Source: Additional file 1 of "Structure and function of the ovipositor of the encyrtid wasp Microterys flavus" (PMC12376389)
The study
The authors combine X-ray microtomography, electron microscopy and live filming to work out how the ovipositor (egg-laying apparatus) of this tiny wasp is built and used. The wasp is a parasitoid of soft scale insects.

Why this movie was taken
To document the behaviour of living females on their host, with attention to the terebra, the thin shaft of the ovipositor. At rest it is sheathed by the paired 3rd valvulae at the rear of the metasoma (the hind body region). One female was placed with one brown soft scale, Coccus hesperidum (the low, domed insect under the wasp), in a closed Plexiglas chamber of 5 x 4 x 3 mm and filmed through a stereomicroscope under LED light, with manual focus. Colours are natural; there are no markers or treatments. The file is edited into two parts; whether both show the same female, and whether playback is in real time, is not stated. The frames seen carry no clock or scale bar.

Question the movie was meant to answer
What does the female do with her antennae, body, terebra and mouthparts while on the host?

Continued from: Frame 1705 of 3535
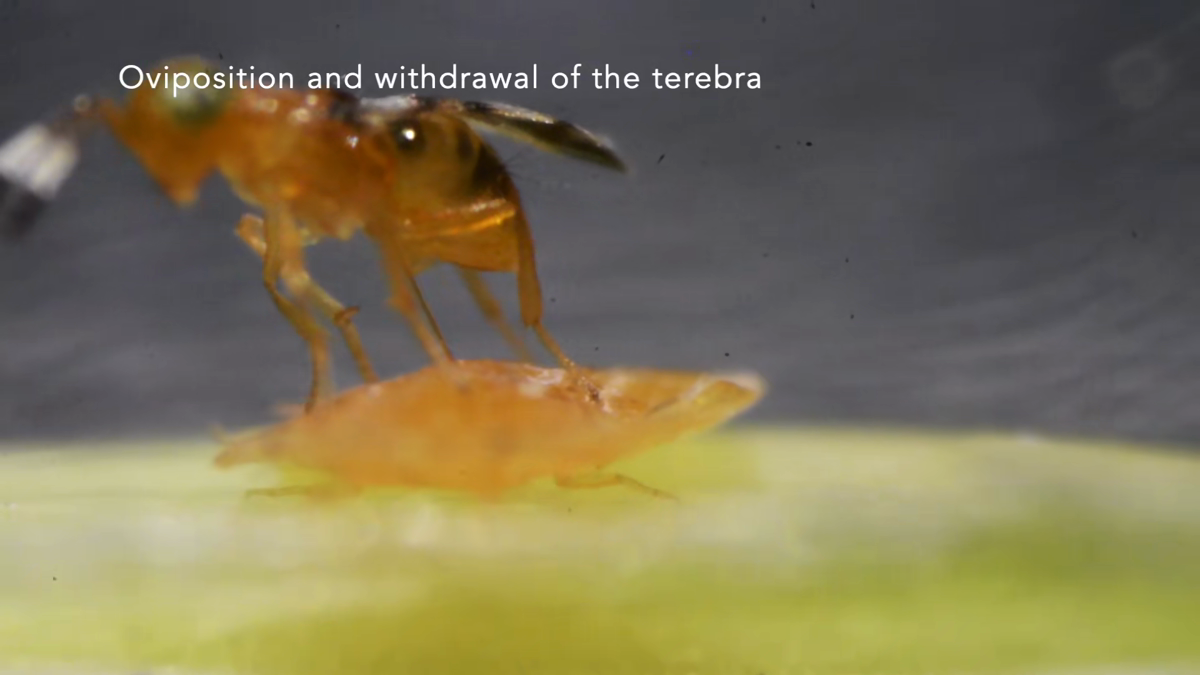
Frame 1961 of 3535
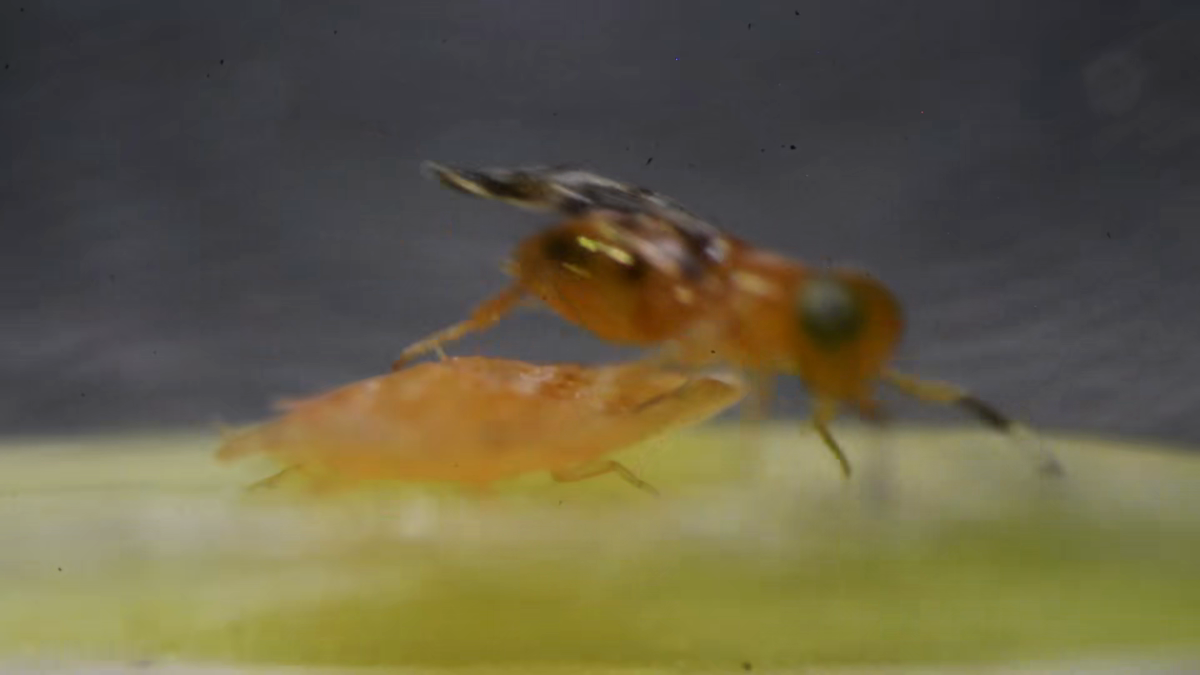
The female has ended this oviposition bout: her terebra is out and she is leaving the scale. For most of the interval she holds the high stance with the shaft still reaching the host, shifting slowly forward toward the end. She then frees it quickly, the last extraction falling between the views. Her metasoma returns to horizontal with no shaft exposed, probably because the terebra has swung back between the 3rd valvulae.

She first heads down one end of the scale, then reverses and descends the lifted end, her antennae reaching toward the leaf, probably resuming search. No feeding at the puncture is seen, though her return across the host is not fully followed.

A tiny, slender, pale projection now stands at the former entry point. It keeps its place and slant on the scale while her legs move away, return and move again, so it is not a leg tip. It is probably the stalk of a newly laid egg, the first visible sign that oviposition occurred; the site was hidden by legs and shaft beforehand, so an older stalk or a strand of wax or drawn-out tissue cannot be excluded. The scale keeps its lifted margin and spread legs without her weight or terebra, so neither is needed to hold that posture.

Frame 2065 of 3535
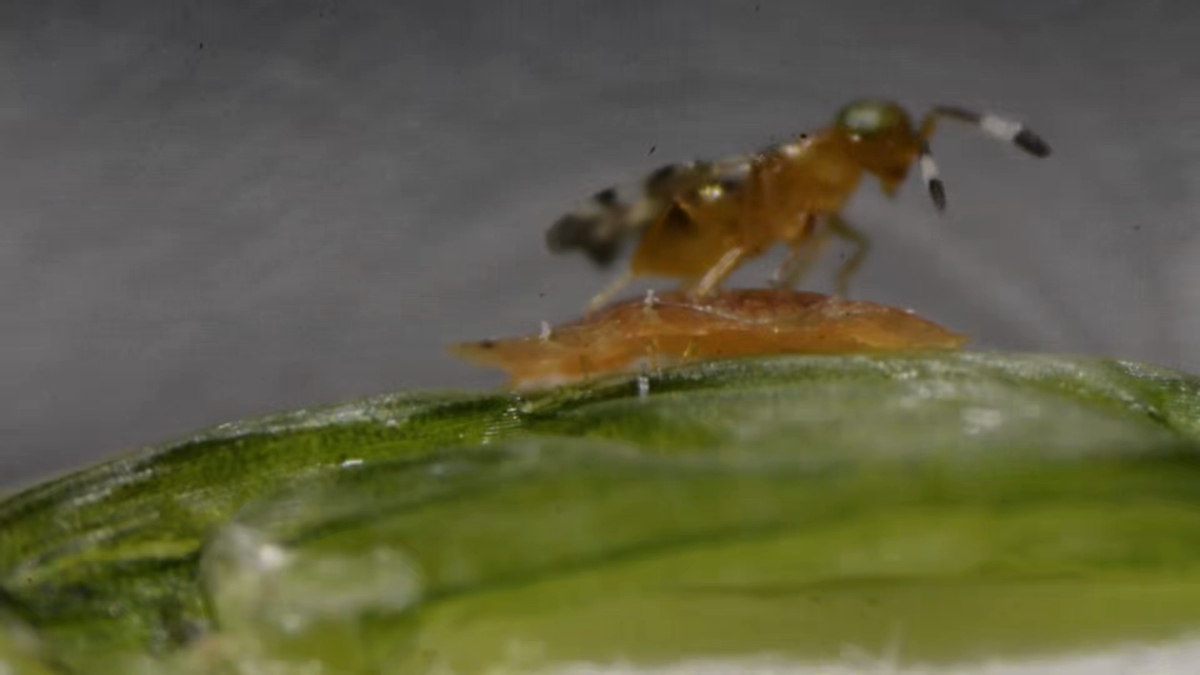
The story now turns from using the scale as a nursery to using it as food, as the Part 2 title says. The female, perhaps a different one, stands on another flattened scale on a different leaf surface, so this does not directly follow the earlier bout.

She is not feeding yet: her head is high, her mouthparts are well clear of the cuticle, and both antennae are held forward off the host. Her body slopes back so that the metasoma sits close above the scale, resembling the drilling stance. This would fit the usual parasitoid sequence, in which the terebra opens a wound before the female turns to drink haemolymph, whose protein and lipid can support egg maturation. No shaft can be told apart from her pale legs, so insertion is unproven.

Small pale tufts on this scale and beside it, probably wax or debris, are a further reason for caution about the possible egg stalk noted earlier.

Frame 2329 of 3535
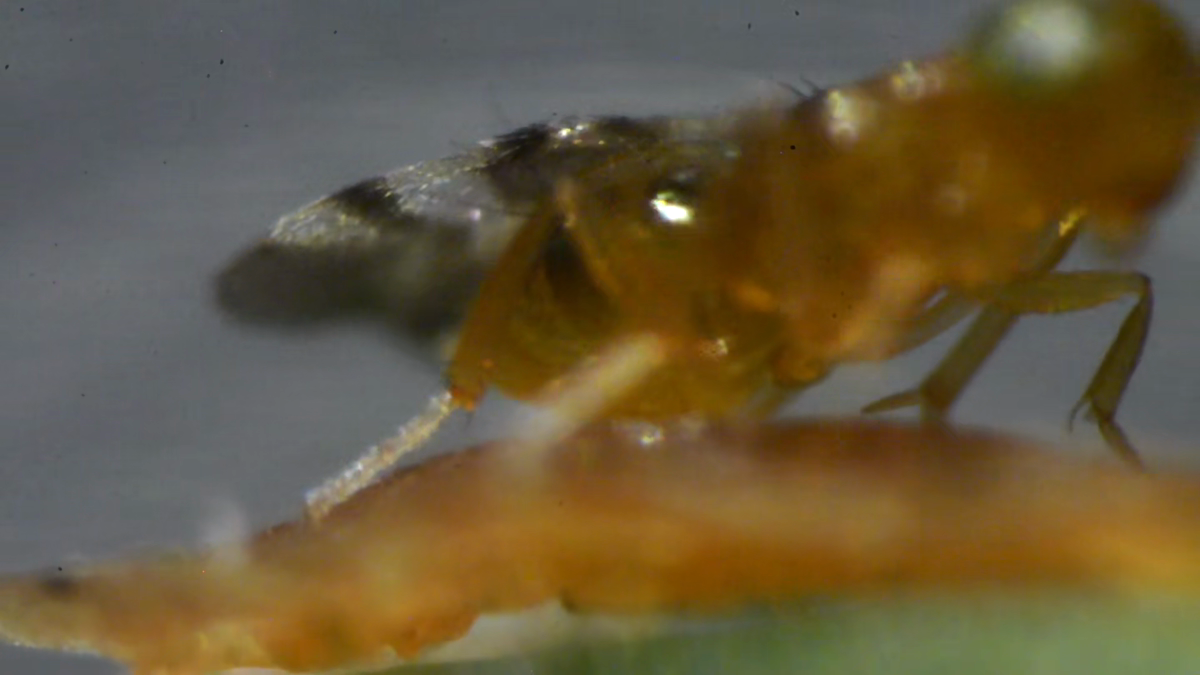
The female pumps her terebra in and out of this scale while swinging her whole body, so the "assessment" named in the caption is internal probing. After the film moves to a close view, a thin, dark, unjointed shaft runs from a tapering cone under the front of her metasoma to the cuticle. It disappears as the cone sinks to the scale and reappears as she lifts, through about five deep thrusts, one every 40 frames or so; at the end the metasoma's underside rests on the cuticle. This establishes the insertion that was unproven in the previous note.

Between thrusts she changes from a steep stance to a nearly level one, and the shaft tilts from about 45° with its base toward her tail to about 60° with its base toward her head. The shaft's successive directions cross at nearly one point just behind the crest of the scale's back, beside a small shiny spot, so she is levering through a single puncture. Inside, the tip should sweep an arc, probably exposing its sensilla to more tissue or cutting a wider wound than a straight stab would; spreading venom is another possibility.

Her mouthparts remain well above the host, so she is not feeding. The rough, pale rod behind her is a hind tarsus, continuous with the tibia, not the ovipositor. The scale shows no visible response.

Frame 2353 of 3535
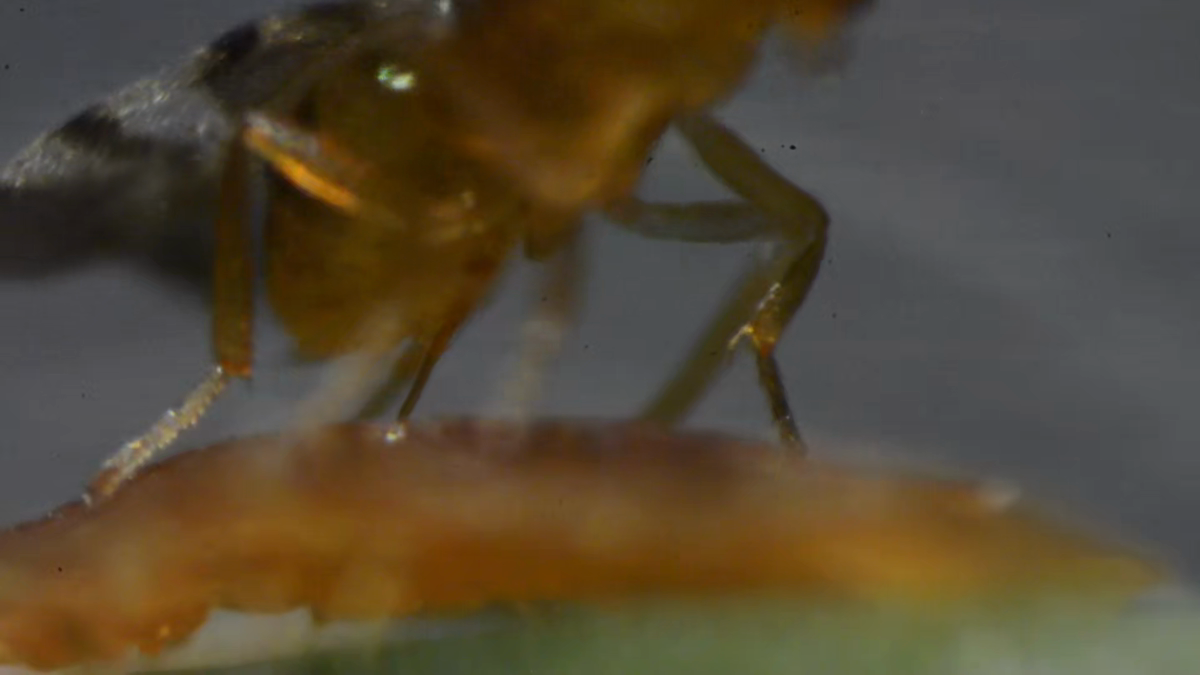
The female now has her terebra partly drawn back, then eases it a little further out, probably while still working inside the host before any feeding. The film cuts briefly to black, hiding the change from deep insertion. Afterwards she stands steeply on straighter hind legs, and the dark shaft shows again between the cone under her metasoma and the cuticle. It then lengthens modestly as her metasoma rises, while its contact point stays put.

That contact lies at the same place on the scale as the small shiny spot seen below her metasoma during the deep insertion, so this is probably the same puncture, not a new site. The spot could be a bead of haemolymph, but glossy cuticle or wax would look alike, and it does not visibly grow.

Moving the shaft in one hole could sample more tissue or enlarge a feeding wound. Her mouthparts remain far above it, the tip has not emerged, and the scale shows no clear response.

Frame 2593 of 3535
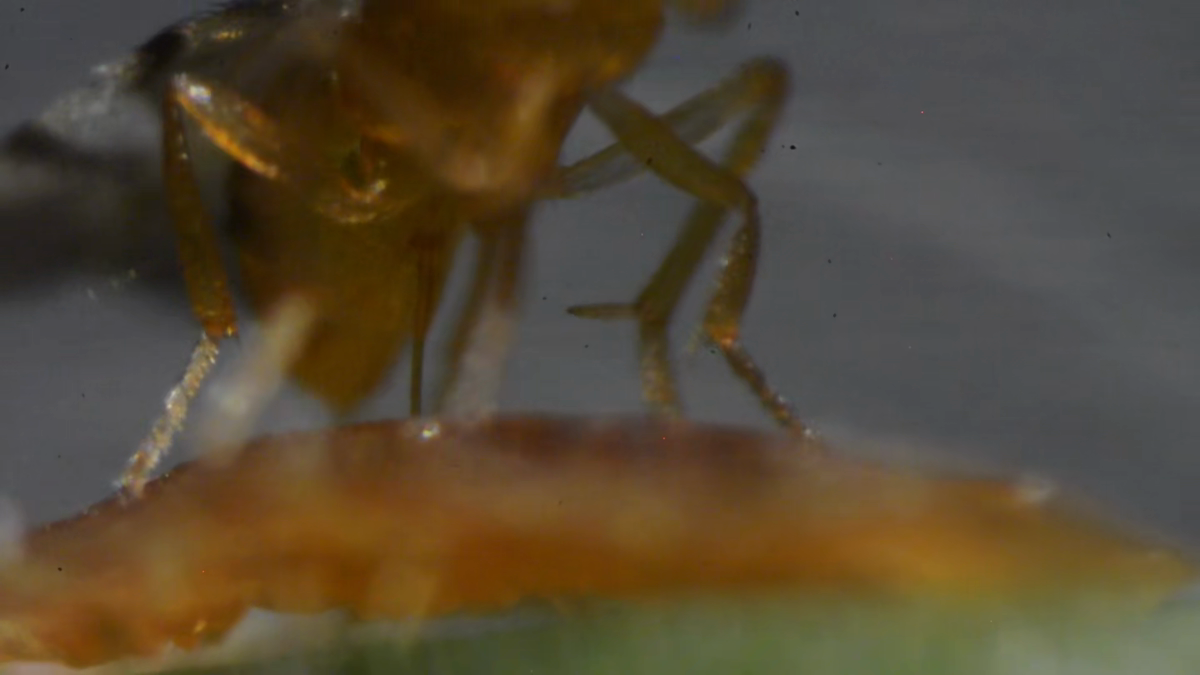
The female keeps working her terebra in and out of the same puncture, so the host assessment and envenomation named in the caption are better supported as one prolonged probing bout. The shaft's contact stays beside the same shiny spot. Above it, the exposed length changes repeatedly: it is modest while she stands steeply, very short when the cone under her metasoma sinks almost to the cuticle, then longer than at any time since the cut as the cone lifts away. That last rise partly withdraws the shaft, which now stands nearly upright, but its tip has not left the scale.

She briefly lifts and resets one of the leading legs, probably keeping her brace as her body shifts. Varying depth could expose sensilla on the terebra to different tissues, spread venom or widen a wound for feeding. Venom flow is not visible, and the scale shows neither struggle nor a change that would reveal paralysis. The spot has not clearly grown, which gives no support for bleeding.

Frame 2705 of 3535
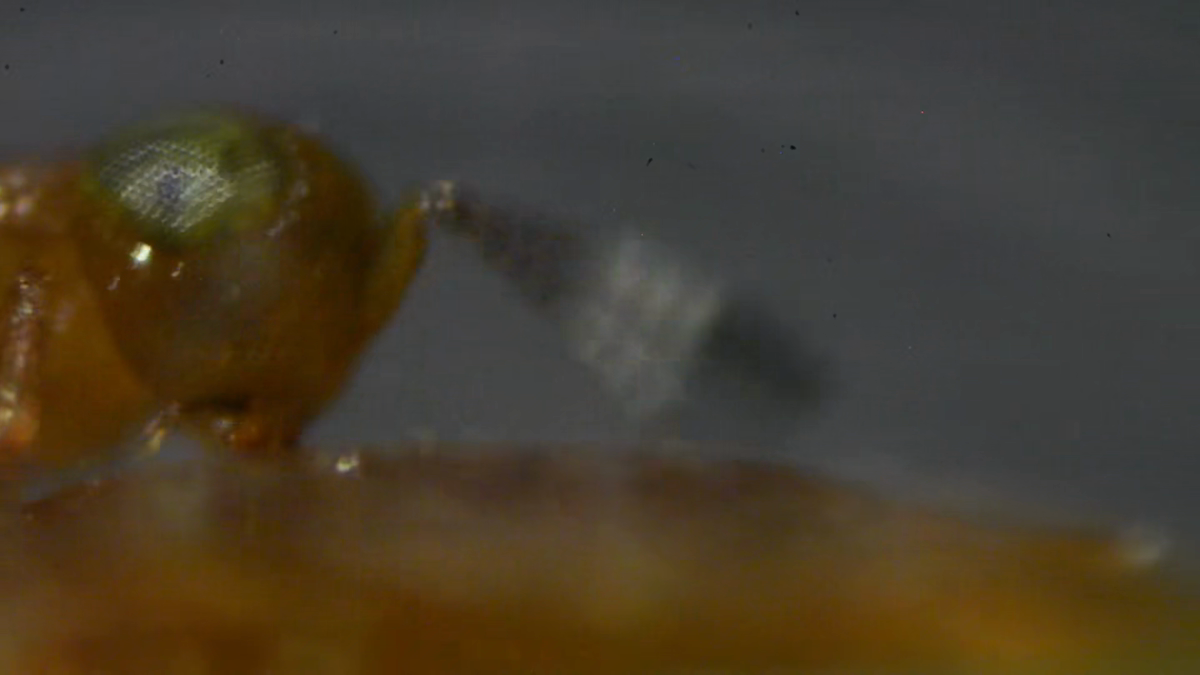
The female switches from drilling to seeking food at the wound she made. After a fade and a closer view, her terebra is still planted beside the shiny spot, leaning slightly with its base toward her head and hardly moving. She then frees it quickly, though the extraction itself is not visible, and ends up behind the puncture still facing the same way, so she has probably backed up. One antennal club drops to the cuticle just short of the spot, then lifts forward as her head comes down. Chemoreceptors on the club could guide her mouth to haemolymph.

Her mouthparts are now at or almost at the cuticle, a little behind the spot. The caption says she is feeding on leaking fluid, but swallowing and flow are not visible, and she may still be arriving. The spot persists without the terebra, so it is not a glint on the shaft. It was already there during the early thrusts and has not clearly grown, so a haemolymph bead is possible but so is a fixed feature of the cuticle. This sequence supports a feeding role for the earlier probing, without excluding venom or assessment.

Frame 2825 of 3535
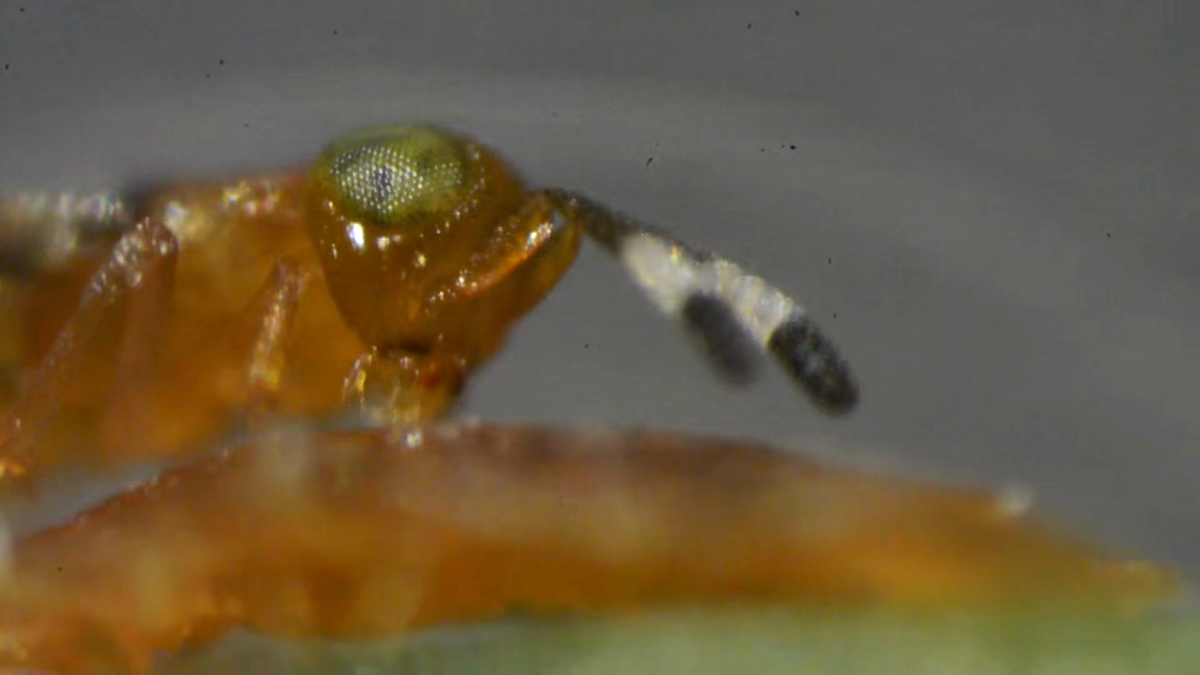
The female is now most likely feeding at the wound, with repeated nods of the head. She moves forward a short way, bringing her mouthparts over the shiny spot where the terebra had been planted, and stays there for the rest of the interval. Her head rises and sinks about five times while her feet and the host stay put. At each rise a pale, soft-looking part of the mouthparts stretches down toward the spot; at each fall the mouth closes on the cuticle again. This is probably the labium and maxillae extending and folding, which in wasps generally lap up liquid that a muscular pump in the head then draws in. The nodding could help draw fluid out or press on the wound. It recurs at one place, so she is unlikely still to be searching.

Both antennae settle forward and mostly clear of the cuticle, suggesting that close sensing has passed to the mouthparts and palps. The spot is still visible beneath them and neither clearly grows nor shrinks, so it may be a haemolymph bead replenished as she drinks, or simply wet or glossy cuticle. Swallowing is not visible, and the scale does not react.

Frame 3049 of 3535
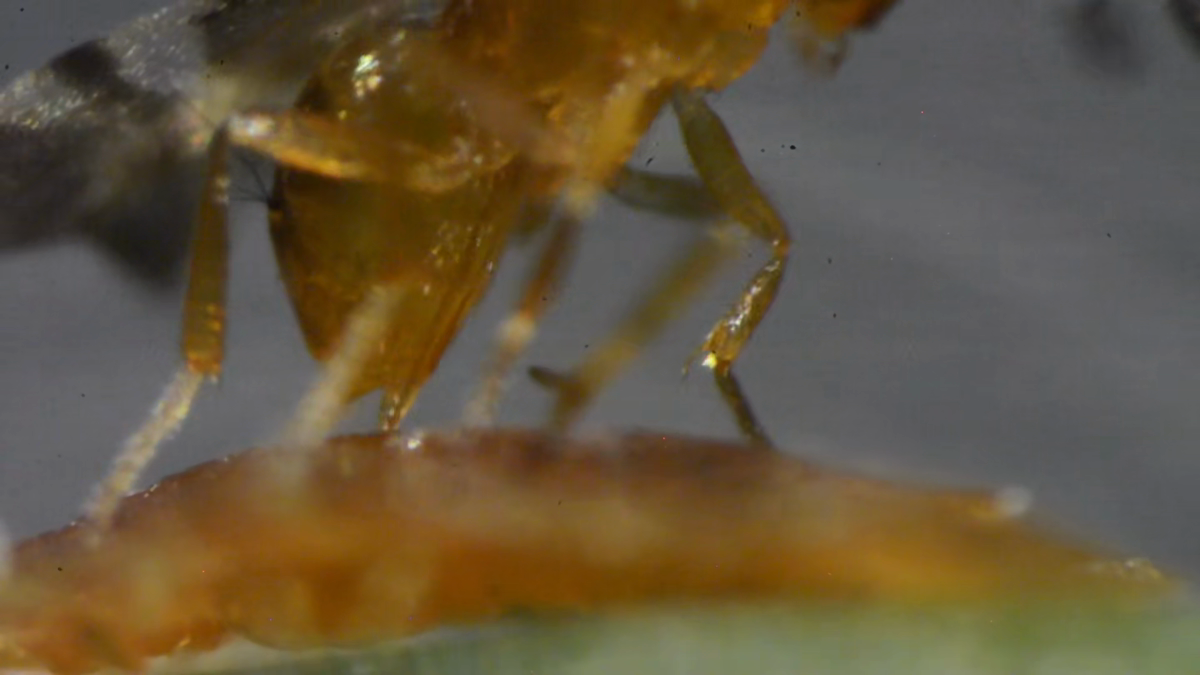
The female breaks off feeding and returns to the wound with her terebra, so stabbing and drinking now look like an alternating cycle. Her mouthparts first stay at the puncture, then shift just past it with her head still low. She then walks quickly forward with her antennae lowered, bringing her metasoma over the same site. Standing steeply with her head high, she has the tapering cone under her metasoma almost touching the cuticle, and a short stub of shaft bridges the gap beside the shiny spot.

She has probably reinserted the terebra in or very near the old hole. The stub changes little afterwards, so neither its depth nor renewed in-and-out probing is clear. Haemolymph clots in many insects, and a wound may stop yielding as internal pressure falls; a fresh stab could restore flow, although renewed probing or egg laying is possible.

The spot survives her feeding almost unchanged, which weakens the reading of it as a haemolymph bead unless it was replenished. The scale shows no visible response.

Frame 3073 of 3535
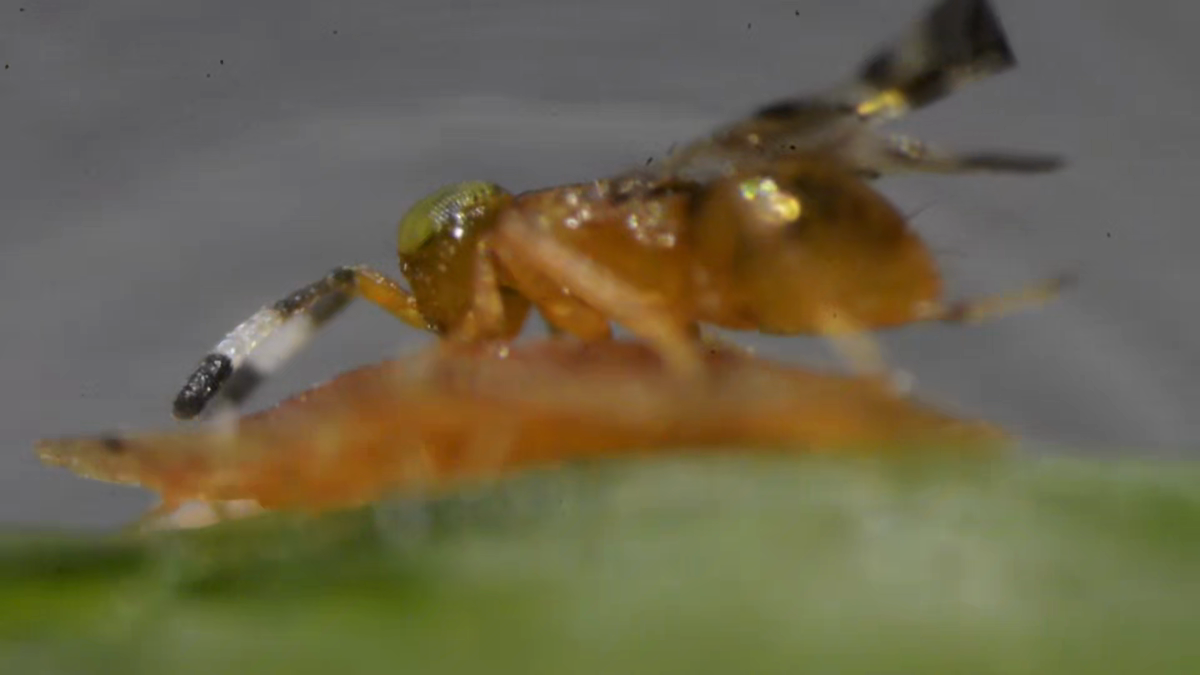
The female is again head-down at the host, probably feeding, but the film fades to black before this view, so the switch from stabbing to drinking is hidden. Up to the fade, her terebra stays planted beside the shiny spot with no clear change in depth, leaving the purpose of that reinsertion unresolved.

Afterwards a female stands low and nearly level on a flattened scale, now facing the opposite way along it. Her mouthparts are at or very near its back, her antennae are held forward with the clubs clear of the cuticle, and no shaft shows beneath her metasoma. The terebra has probably returned to its sheath. A dark fleck near the raised end and a pale tuft on the back match the scale seen since the start of Part 2, so this is probably the same host, although she could be another female. The thin rod trailing behind is probably a hind leg lifted off the host.

The scale's raised end, with pale appendages beneath, was already raised when Part 2 began, so nothing here shows the posture developing in response to feeding. The fleck could be an eye, which would make this the head end. Fluid uptake is not visible.

